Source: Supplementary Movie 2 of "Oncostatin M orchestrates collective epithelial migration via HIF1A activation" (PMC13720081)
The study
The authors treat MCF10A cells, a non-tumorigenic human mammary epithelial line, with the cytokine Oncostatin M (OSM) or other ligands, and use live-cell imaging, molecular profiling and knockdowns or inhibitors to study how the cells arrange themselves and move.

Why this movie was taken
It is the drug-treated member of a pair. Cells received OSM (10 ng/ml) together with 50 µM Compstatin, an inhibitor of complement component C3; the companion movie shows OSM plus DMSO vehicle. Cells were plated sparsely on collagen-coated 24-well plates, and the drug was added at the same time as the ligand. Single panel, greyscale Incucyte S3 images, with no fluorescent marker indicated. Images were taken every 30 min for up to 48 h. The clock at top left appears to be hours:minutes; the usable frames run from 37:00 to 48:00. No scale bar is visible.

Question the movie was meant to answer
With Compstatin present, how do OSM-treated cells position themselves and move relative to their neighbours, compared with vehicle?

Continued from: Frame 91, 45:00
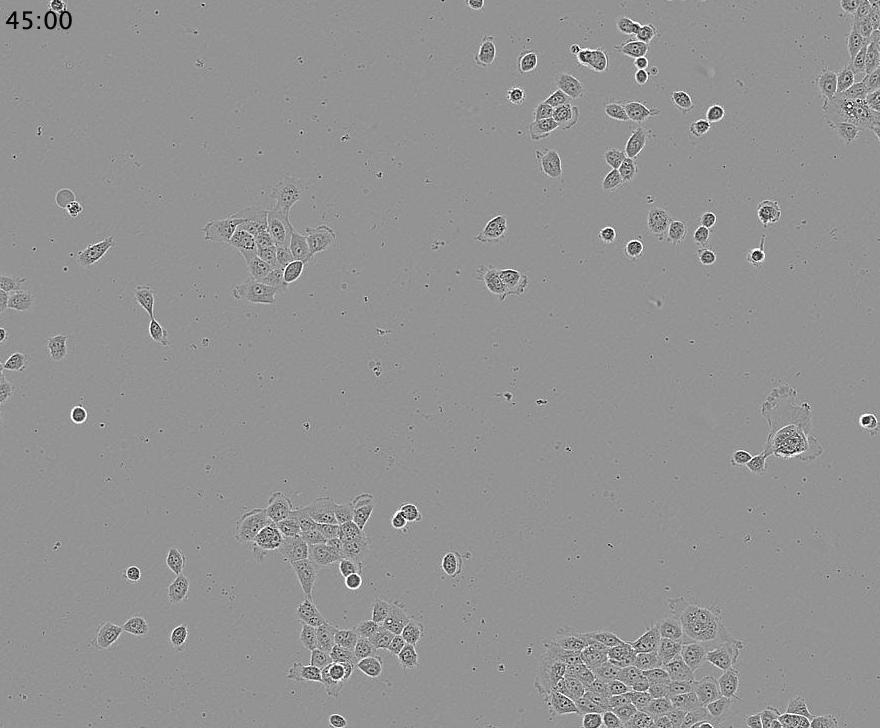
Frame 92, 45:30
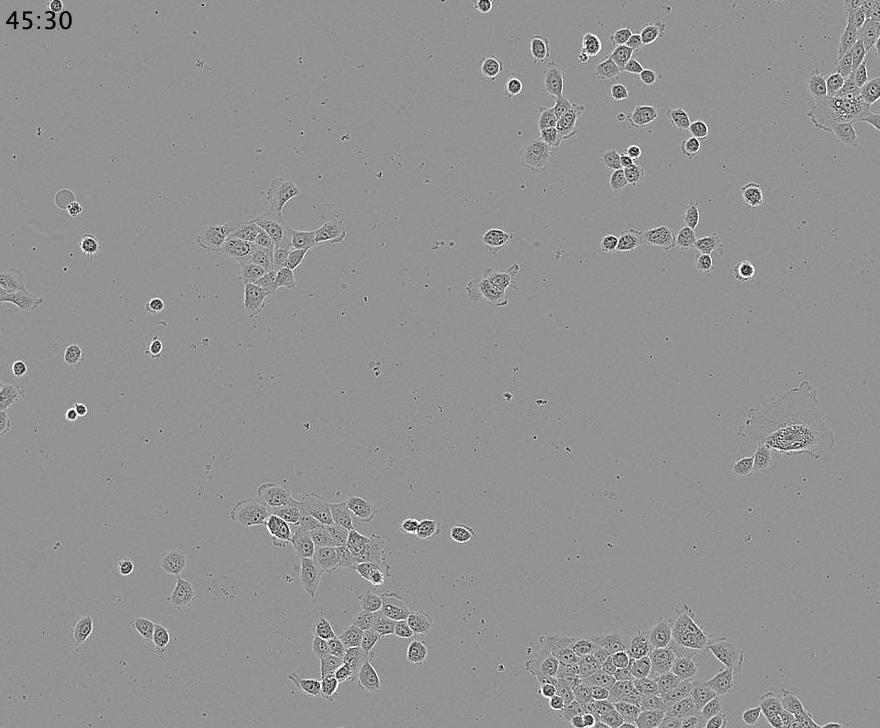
With C3 still blocked, scattered cells now gather, while the stretched bridge in the lower-middle island gives way. In the loose group, neighbours closed their gaps to form a branched chain of about seven cells. Nearby, a single joined the pair formed by 45:00 to make a threesome, and cells at the top drew into one larger cluster. The upper island also gained a cell at its base. Many of these contacts are narrow, so they are probably young junctions that may not last. The cell with the thin process withdrew it and moved away from its former partner.

The lower-middle bridge probably failed because its few junctions bore the pull of both masses, although their cells nearly meet at another point. The long-tethered daughters on the left finally parted and both rounded, consistent with tether failure followed by contraction. A round cell below them became two small touching cells, probably by division.

Such group-wide gathering shows that Compstatin leaves cells able to assemble; chance encounter or residual attraction could explain it.

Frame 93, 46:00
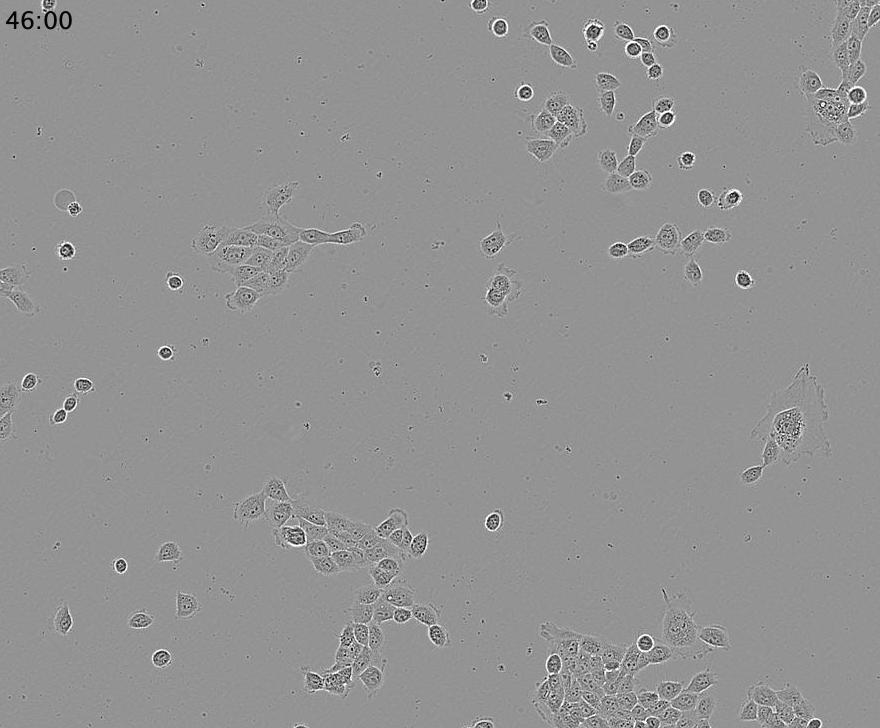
With C3 still blocked, the lower-middle island restores contact within 30 min of losing its bridge, but by another route. The stretched bridge cell appears to have recoiled into the upper mass, and the two masses now touch at the point where they had nearly met. The upper mass also captured the neighbouring pair, so losing one junction does not stop protruding margins from making others.

In the loose group, cells swapped partners. Two members of a threesome joined a larger cell, which now links through a file to the cluster below in a chain of about eight, while the third became single. The seven-cell chain lost its upper cell, which probably moved beside the nearby round cell. The top cluster shed a pair, and both lower-left pairs separated.

The left island extended a stretched two-cell arm without breaking, so some narrow junctions do bear traction. The very large cell's lamella narrowed to a point, but both small followers stayed in file with it. Turnover remains compatible with ordinary motility.

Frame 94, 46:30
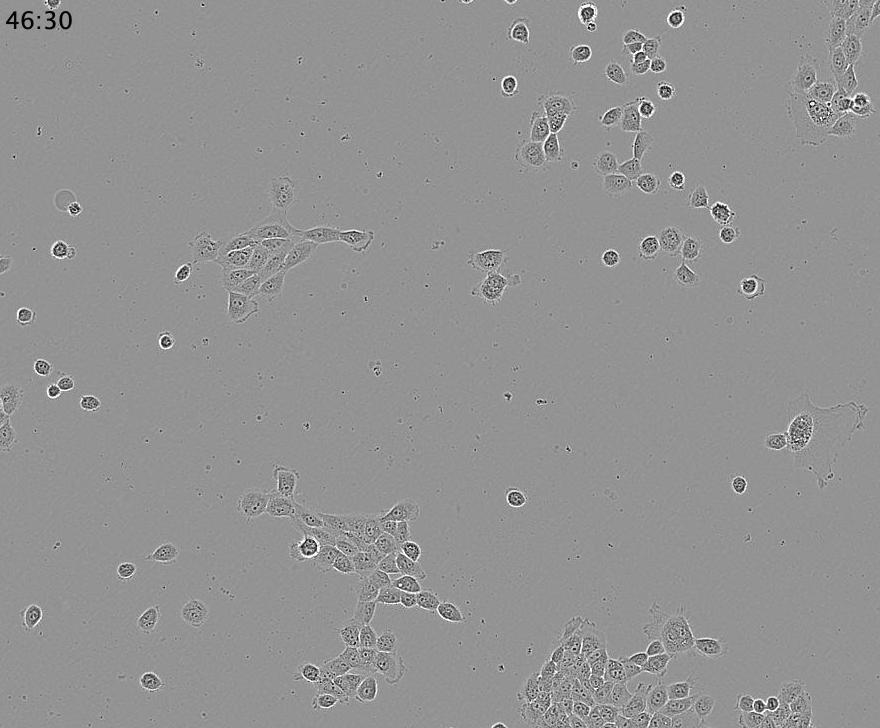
With C3 still blocked, contact in the loose group is being redistributed rather than simply gained or lost. The six-cell chain lost both ends: its outer cell became a rounded single, and the opposite one probably moved up beside two cells that now meet at a narrow point. Three core cells stayed together, and the lower cell gained a slender link to them. The eight-cell file above kept its continuity, though its upper members probably changed. At the top, one group packed into a tighter cluster while a neighbouring pair parted.

The lower-middle island's masses remain joined, but their connection narrowed to a few cells as a four-cell arm extended from its side. The left island's two-cell arm also held, so narrow contacts can persist for at least 30 min.

The very large cell swung its lamella away from its followers; one kept contact, the other rounded and separated, probably because its junction failed during the turn. This again fits ordinary motility, with vehicle needed to judge Compstatin.

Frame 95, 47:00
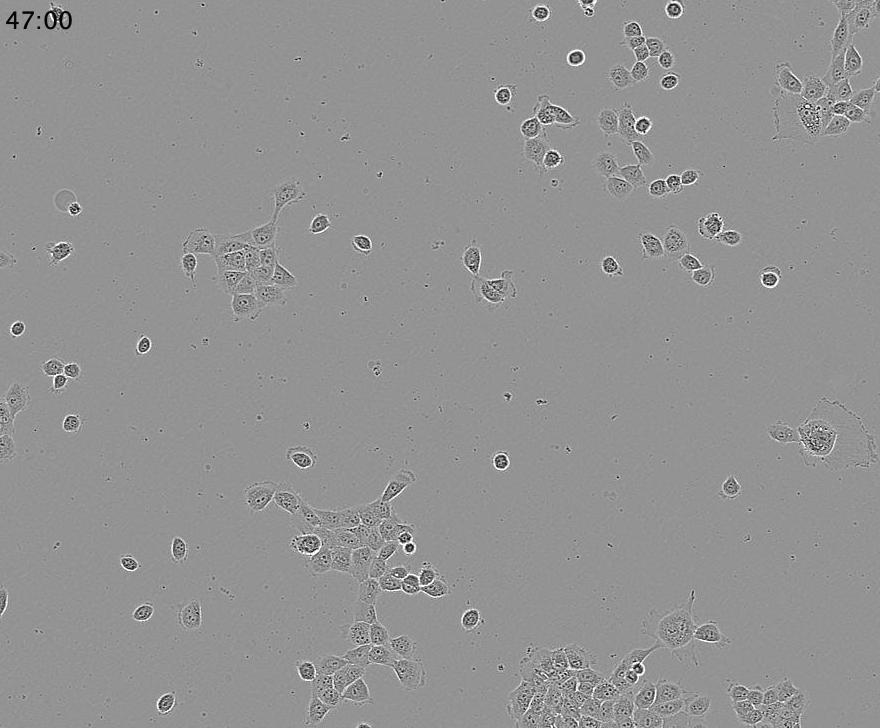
With C3 still blocked, the outlying arms of the islands shed cells while their cores hold, so persisting for one interval did not make those narrow junctions secure. The left island's two-cell arm, which I cited as bearing traction, has become two separate singles, whose compact shape suggests recoil after tether failure. The lower-middle island lost the end of its side arm and a cell from its upper corner, but the arm's remaining cells packed closer and the few-cell bridge between masses survived. A round cell at its edge became two small touching cells, probably daughters.

Scattered cells again exchanged partners. In the loose group, the file's end cell left it, and a row of three formed beside it, probably by convergence with two nearby cells rather than division, since the local cell count is unchanged. A lower-left pair and single also closed into a threesome.

The very large cell rounded its pointed lamella into a broad fan, with one follower still attached. Failure and regain remain compatible with ordinary motility.

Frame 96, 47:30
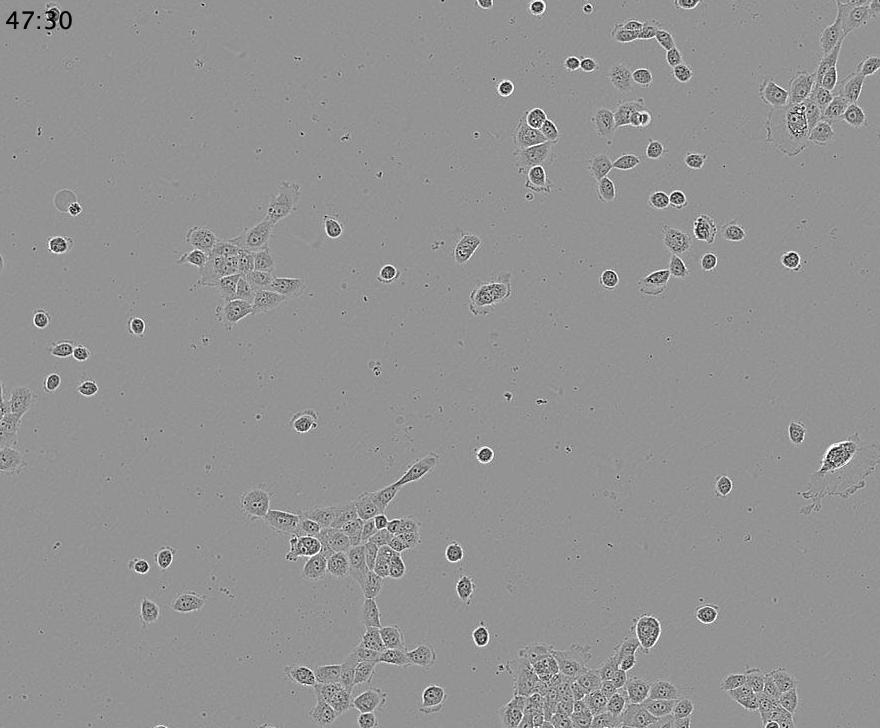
With C3 still blocked, separation now outweighs gathering, and cells that bridge others are the ones that fail. In the loose group, the connecting cell of the long file rounded and came free, leaving a threesome below. The row of three shed a member, supporting convergence over division for its origin, and a neighbouring pair parted. At the top, a tight cluster lost two cells from its base while the rest drew out into a single-file chain, which probably gained a nearby single at its end, so a packed group can loosen both by losing members and by rearranging.

The lower-middle island lost cells from its side arm, probably the new singles nearby, while the rest packed closer and the bridge thinned but held. At the lower-right island's edge, the large cell pulled in its long protrusions and became compact, and its partner ended up alone, as contraction outpulling a small junction would predict. The very large cell swung its lamella around and lost its last follower.

Two round cells became touching small pairs, probably daughters. Vehicle must still decide Compstatin's part.

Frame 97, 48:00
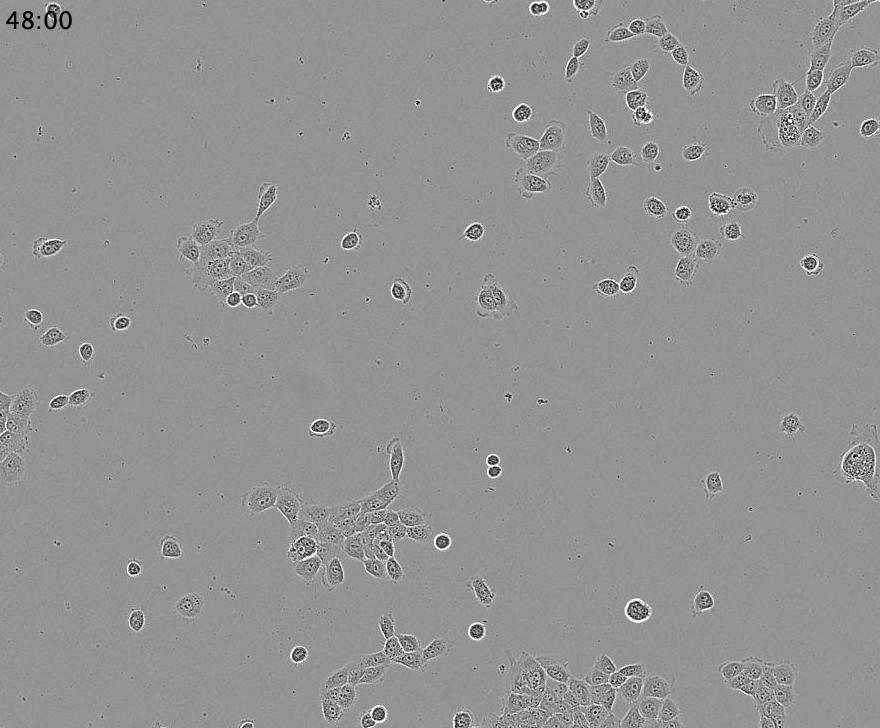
With C3 still blocked, the movie ends with the same turnover: the lower-middle island's thinned bridge failed, leaving a cell-free gap between its masses. The upper mass kept its long arm and packed core, while the lower one drew out into a narrow band, as expected if few junctions carry the traction.

Other marginal cells left too. The upper island shed a round cell while its remaining four spread, and the large cell atop the lower-right island rounded and detached, perhaps entering mitosis. Yet in the loose group an open threesome became a compact one, probably after exchanging a member, and a new pair formed nearby. That pair probably arose by encounter between the departing member and a lone cell rather than by division, since the five cells in that area stayed five. Lower-left cells swapped partners again, and a round cell in the centre became two small touching cells.

The blistered cell is gone, supporting death and detachment. Compstatin therefore permits adhesion, protrusion and division, but only vehicle can show whether it reduces cohesion or attraction.

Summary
MCF10A cells crawl by lamellipodia and join through cadherin junctions. OSM acts through gp130, while Compstatin blocks cleavage of C3. From 37:00 to 48:00 the cells formed two coexisting states. Densely packed islands mostly held together, probably because many shared junctions spread the traction. Scattered cells instead formed small contacts that often failed or changed partner within 30 to 60 min.

Separation was prominent around 41:00–41:30, when chains broke and the lower-middle island split. From 43:00 to 44:00 that island regained cells and fused with the cluster below. It then gathered into two masses joined by a bridge that failed at 45:30, reformed by another route at 46:00 and failed again by 48:00. Its long arm and the left island's core persisted. Even the lower-right island did not stay whole in view: from 45:30 a compact group lay apart from its flank. Division supplied new neighbours throughout. Contact was therefore continually made and lost, and the field never became either one sheet or all singles.

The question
With Compstatin, OSM-treated cells keep adhesion and collective protrusion, since islands form, fuse (44:00) and extend arms. But they coexist with many singles, pairs and loose chains, peripheral contacts turn over quickly and bridges fail (41:30, 48:00).

The vehicle movie looks clearly different. Both fields start sparse, with islands growing during the first day, but they then diverge. Objects the size of one cell rise with Compstatin from about 5 at 0 h to 16 at 37:00 and 28 at 48:00, while in vehicle they fall from 8 to about 2–4 over 37:00–48:00. Large groups hold about 58–72% of the cell-covered area with Compstatin and 83–95% in vehicle. In vehicle a pair at 24:00 became four joined cells by 48:00, a small trio and a pair merged by 34:00, and larger islands also fused.

This pair of movies therefore supports weaker cohesion or retention under Compstatin, as expected if C3 fragments help hold OSM-treated cells together. C3a does mediate mutual attraction in neural crest (PMC3272547). The evidence is one field per condition, and the Compstatin field holds more cell-covered area, so replicates are needed. Neither movie reports C3 activity, and weaker attraction, weaker junctions, greater single-cell motility and off-target effects would look alike. C3a add-back, C3 knockdown and tracking of contact lifetime would separate them.

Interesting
1. A very large cell left the lower-right island around 41:30, repeatedly redirected its lamella and had lost its last follower by 47:30. Another large, granular cell stayed in the upper-right island (46:00, 48:00). Vehicle islands also contain a large vacuolated cell, so such cells need not be caused by Compstatin. One origin may be failed division: beside the lower-middle island a round cell became three bodies at 42:30, then a single large round cell at 43:00, and a large granular cell later sat in the island's edge there. Whether these are the same cell is probable, not certain. DNA content, nuclear count and senescence markers would test this.

2. Island fission usually began at bridges a few cells wide, while cores persisted. This suggests cohesion depends on junction number relative to traction. I am moderately confident of the pattern, less so of the mechanism. E-cadherin imaging with traction-force microscopy, plus mild myosin inhibition, could test it.

3. The daughter pair on the left, already two touching cells at 40:30, stayed joined until at least 45:00 and had parted by 45:30, despite pulling in opposite directions. The link could be an unresolved cytokinetic bridge rather than a cadherin junction. I am unsure. Midbody and tubulin markers with E-cadherin would distinguish them.

